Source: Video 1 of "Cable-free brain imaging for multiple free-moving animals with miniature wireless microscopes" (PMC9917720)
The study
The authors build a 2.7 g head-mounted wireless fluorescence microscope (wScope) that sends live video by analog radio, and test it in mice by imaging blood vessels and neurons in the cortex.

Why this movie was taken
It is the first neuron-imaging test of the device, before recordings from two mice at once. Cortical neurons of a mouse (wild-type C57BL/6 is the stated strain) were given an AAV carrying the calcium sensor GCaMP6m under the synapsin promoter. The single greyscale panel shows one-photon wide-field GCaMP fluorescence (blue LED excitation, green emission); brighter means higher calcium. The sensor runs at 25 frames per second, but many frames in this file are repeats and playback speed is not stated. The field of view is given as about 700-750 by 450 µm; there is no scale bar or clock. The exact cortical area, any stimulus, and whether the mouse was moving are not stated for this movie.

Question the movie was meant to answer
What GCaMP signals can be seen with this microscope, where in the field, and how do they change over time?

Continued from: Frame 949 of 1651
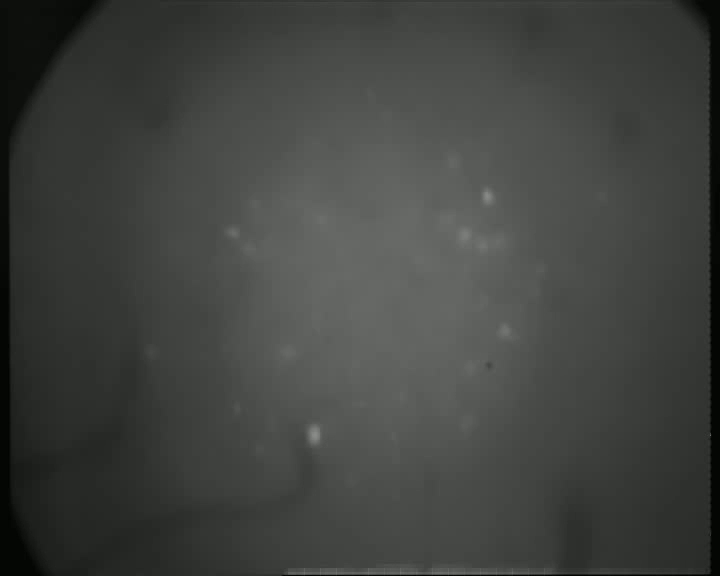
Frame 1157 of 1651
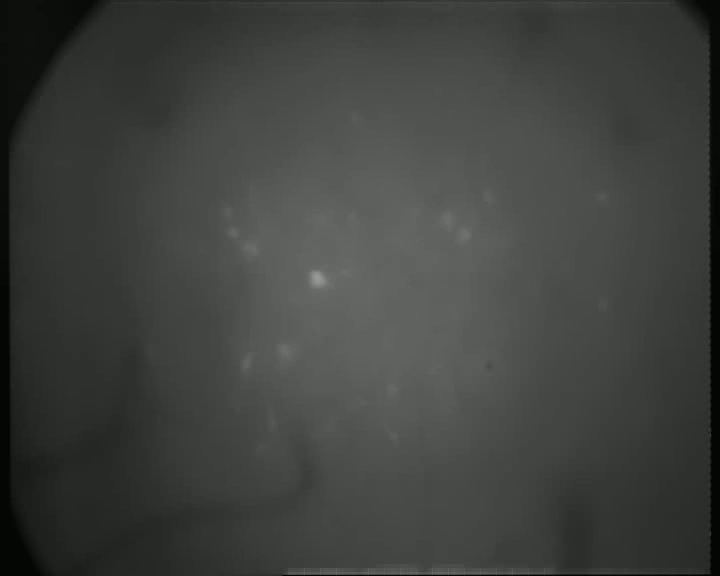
Cortical activity moves from the vessel-end soma and the right cluster to neurons left of centre. The cluster's recently recruited upper neuron and the inner cell, about 45 µm apart, first burst together, the upper one becoming the brightest in the field; both then fade slowly. Shared input may drive them. The vessel-end soma loses calcium, rises briefly again as the left-flank pair reappears, and almost vanishes only after mid-interval.

The pair had nearly disappeared early. Its return coincides with a sideways shift under 1 µm, but its signal outlasts the shift, which fits renewed firing. By the end the inner cell is about as bright as the outer, so it carries its own calcium signal rather than scattered light.

A faint central soma emerges first left of the cluster. Past mid-interval, a much brighter neuron appears about 30 µm to its left; the cluster's upper inner cell, roughly 150 µm away, strengthens about 20 frames later, so one common volley is less likely. The new neuron dims, then rises higher and finishes brightest in the field, suggesting two bursts.

Late on, a lower-left soma becomes distinct and two faint somata appear far to the right. These weaker peripheral changes are less secure.

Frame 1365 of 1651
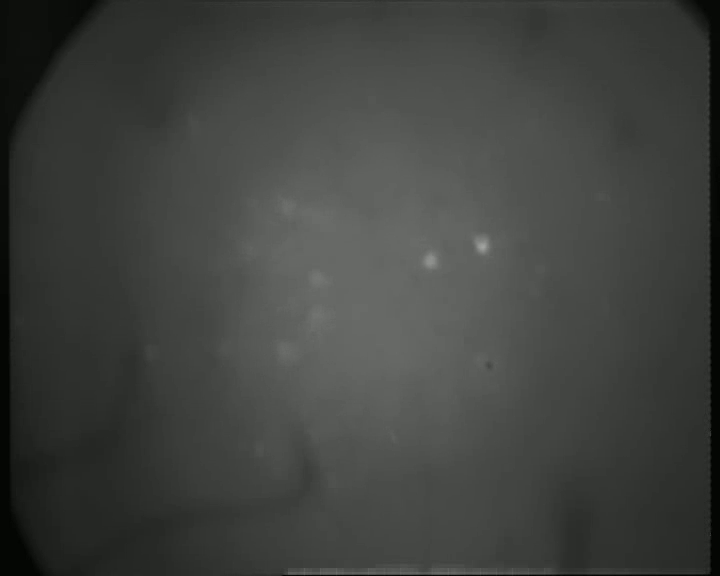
Cortical activity moves from the neuron left of centre back to the right cluster. The left-of-centre neuron stays bright at first, then loses calcium gradually and ends faint. Its smooth decline, halving in about 100 frames, shows no new rise and resembles the fall after other strong bursts here. In real time that would be about 4 s, slower than the 0.5-1.8 s half-decays reported for the slower sensor GCaMP6s delivered by AAV (PMC4177405). Slow calcium clearance, slowed playback or tapering firing could each explain it.

At the inner edge of the right cluster, a neuron gains calcium by mid-interval, dips, then climbs higher and stays raised, suggesting two bursts. Only near the end does a cell about 55 µm away become the brightest in the field, so one shared burst is unlikely to explain both.

Weaker recruitment is also staggered: a soma toward the upper left strengthens and fades, then another appears about 40 µm below the left-of-centre neuron. The left-flank group fades, partly recovers, then dims again. Late on, faint somata emerge above it and beside the left-hand vessel as the diffuse glow rises. The glow grows most on the left of the labelled patch and little at the flanks outside it, which points to local neuropil activity rather than illumination.

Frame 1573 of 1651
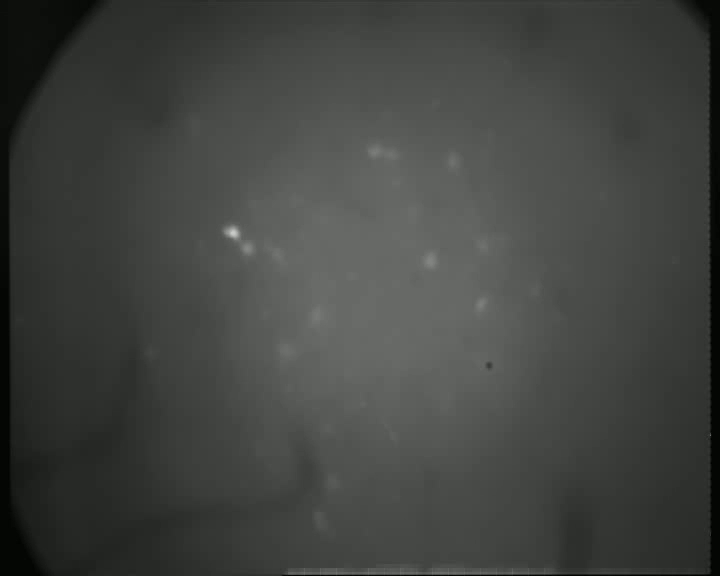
Cortical activity leaves the right cluster's brightest pair, moves through staggered groups and ends with a strong second burst on the left flank. Two somata by the vessel bend gain calcium first, followed by a cell below the left-of-centre group. The cell at the bend and the left-of-centre one fade slowly, while the other vessel-side soma rises again to a later peak. The cluster's outer neuron also declines, whereas its inner-edge neighbour stays bright until late by firing again, so the two are not tightly coupled.

Next, the cluster's uppermost soma brightens, and the left-flank pair follows about 20 frames later, over 200 µm away; the delay makes a single shared burst less likely. The touching top somata appear as both fade, the pair to under half its peak. The pair then returns abruptly, its outer cell now brightest in the field, with a faint third cell on its inner side visible and a lower right-cluster soma strengthening.

The pair's cells rise together each time, which strengthens the case for common input or a local connection. Tissue equally far on the outer cell's other sides barely brightens, so scattered light is not the cause. These recoveries also argue against bleaching.

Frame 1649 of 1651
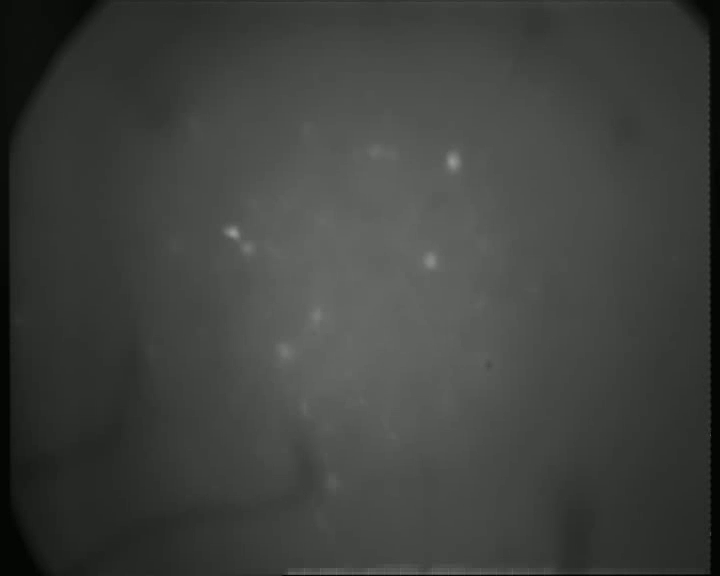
Cortical firing returns to the right cluster through two separately timed neurons. The inner-edge neuron gains calcium first, strengthens until about mid-interval and then eases only slightly, suggesting renewed firing with slow clearance. The cluster's uppermost soma first dims, then brightens sharply late and stays high, as a strong burst would do. They lie roughly 100 µm apart, and their different onsets argue against one shared burst.

Between these rises, a soma at the upper end of the lower vessel appears and fades again. The lower of two cells left of centre strengthens as the uppermost soma begins its rise, which could reflect shared input or chance.

The left-flank pair eases but stays bright, while its third cell, the lower right-cluster soma and the touching top somata lose calcium. Slightly weaker diffuse glow may add to this dimming but cannot produce the rises. Renewed brightening this late shows that these neurons still respond, so their earlier dimming was not permanent bleaching.

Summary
In this cortical patch, firing admits calcium through voltage-gated channels, GCaMP6m binds it and brightens, and pumps and exchangers then lower it again. Activity stayed sparse: typically about nine somata were clearly bright at once, and the active set kept changing. Bursts rose within roughly 10-20 frames and then fell slowly. If playback is real time at 25 frames per second, the movie lasts about 66 s.

A right-sided row led at frame 1 (0 s). By frame 385 (15 s) the right cluster's uppermost cell was brightest. The left-flank pair rose by frame 533 (21 s) and burst repeatedly until shortly before frame 809 (32 s), when the vessel-end soma was also bright. That soma dimmed and burst again by frame 949 (38 s). A left-of-centre neuron led at frame 1157 (46 s). The left-flank pair returned by frame 1573 (63 s), and right-cluster cells brightened again by frame 1649 (66 s).

The diffuse glow rose and fell throughout. It usually changed about twice as much inside the labelled patch as outside, with left and right sides differing, so neuropil calcium is its likeliest source. Illumination may add, especially around frames 465 and 813.

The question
The movie answers this partly. It clearly shows soma-sized GCaMP signals scattered through the central cortex, mostly in the right cluster, left flank, left of centre and beside the lower vessel. Cells brighten and dim separately: compare frames 1, 385, 809 and 1649. Abrupt rises with slower falls (frames 205, 465, 949) fit calcium transients, and late recoveries (1573, 1649) argue against permanent bleaching. Thin streaks, probably dendrites or axons, appear at 841 and 917. The tissue stays within about 1 µm sideways, and at 813 somata keep their width while the glow surges, so focus shifts explain little of this, though faint cells remain uncertain. Spike counts, exact kinetics and the cause of firing remain unknown, because playback speed, behaviour and stimulus are not given.

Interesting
1. The left-flank pair, about 25 µm apart, repeatedly rises together (frames 97, 533, 809, 1573). Scattered light is unlikely: tissue equally far from the outer cell barely brightens, and the inner cell sometimes outshines the outer (soon after 1157). They may share input or a local connection. Sure of the co-variation, unsure of its cause. Two-photon imaging, then paired recordings, would test this.

2. Six of the nine brightest cells at frame 1 are bright again at frame 1649, including the left-flank pair and the right cluster's uppermost and inner-edge neurons. The overlap in number is near chance, although the brightness pattern matches better than most distant frames. The later bursts began up to 70 frames apart, so no single ensemble burst produced it. A recurring ensemble or simply the most active cells could explain it. Low confidence. A longer recording with shuffled-time statistics would separate these.

3. Strong bursts take about 70-110 frames to halve (3-4 s in real time), against 0.5-1.8 s reported for the slower sensor GCaMP6s delivered by AAV (PMC4177405). The left-flank pair stays bright from frame 533 beyond 809 because new bursts (near 565, 680 and 775) arrive before earlier calcium clears. Slowed playback, calcium buffering by abundant sensor or tapering firing could explain the slow falls. Sure of the duration in frames, unsure of its cause. The original timestamps, then cell-attached recording or lower AAV doses, would test this.

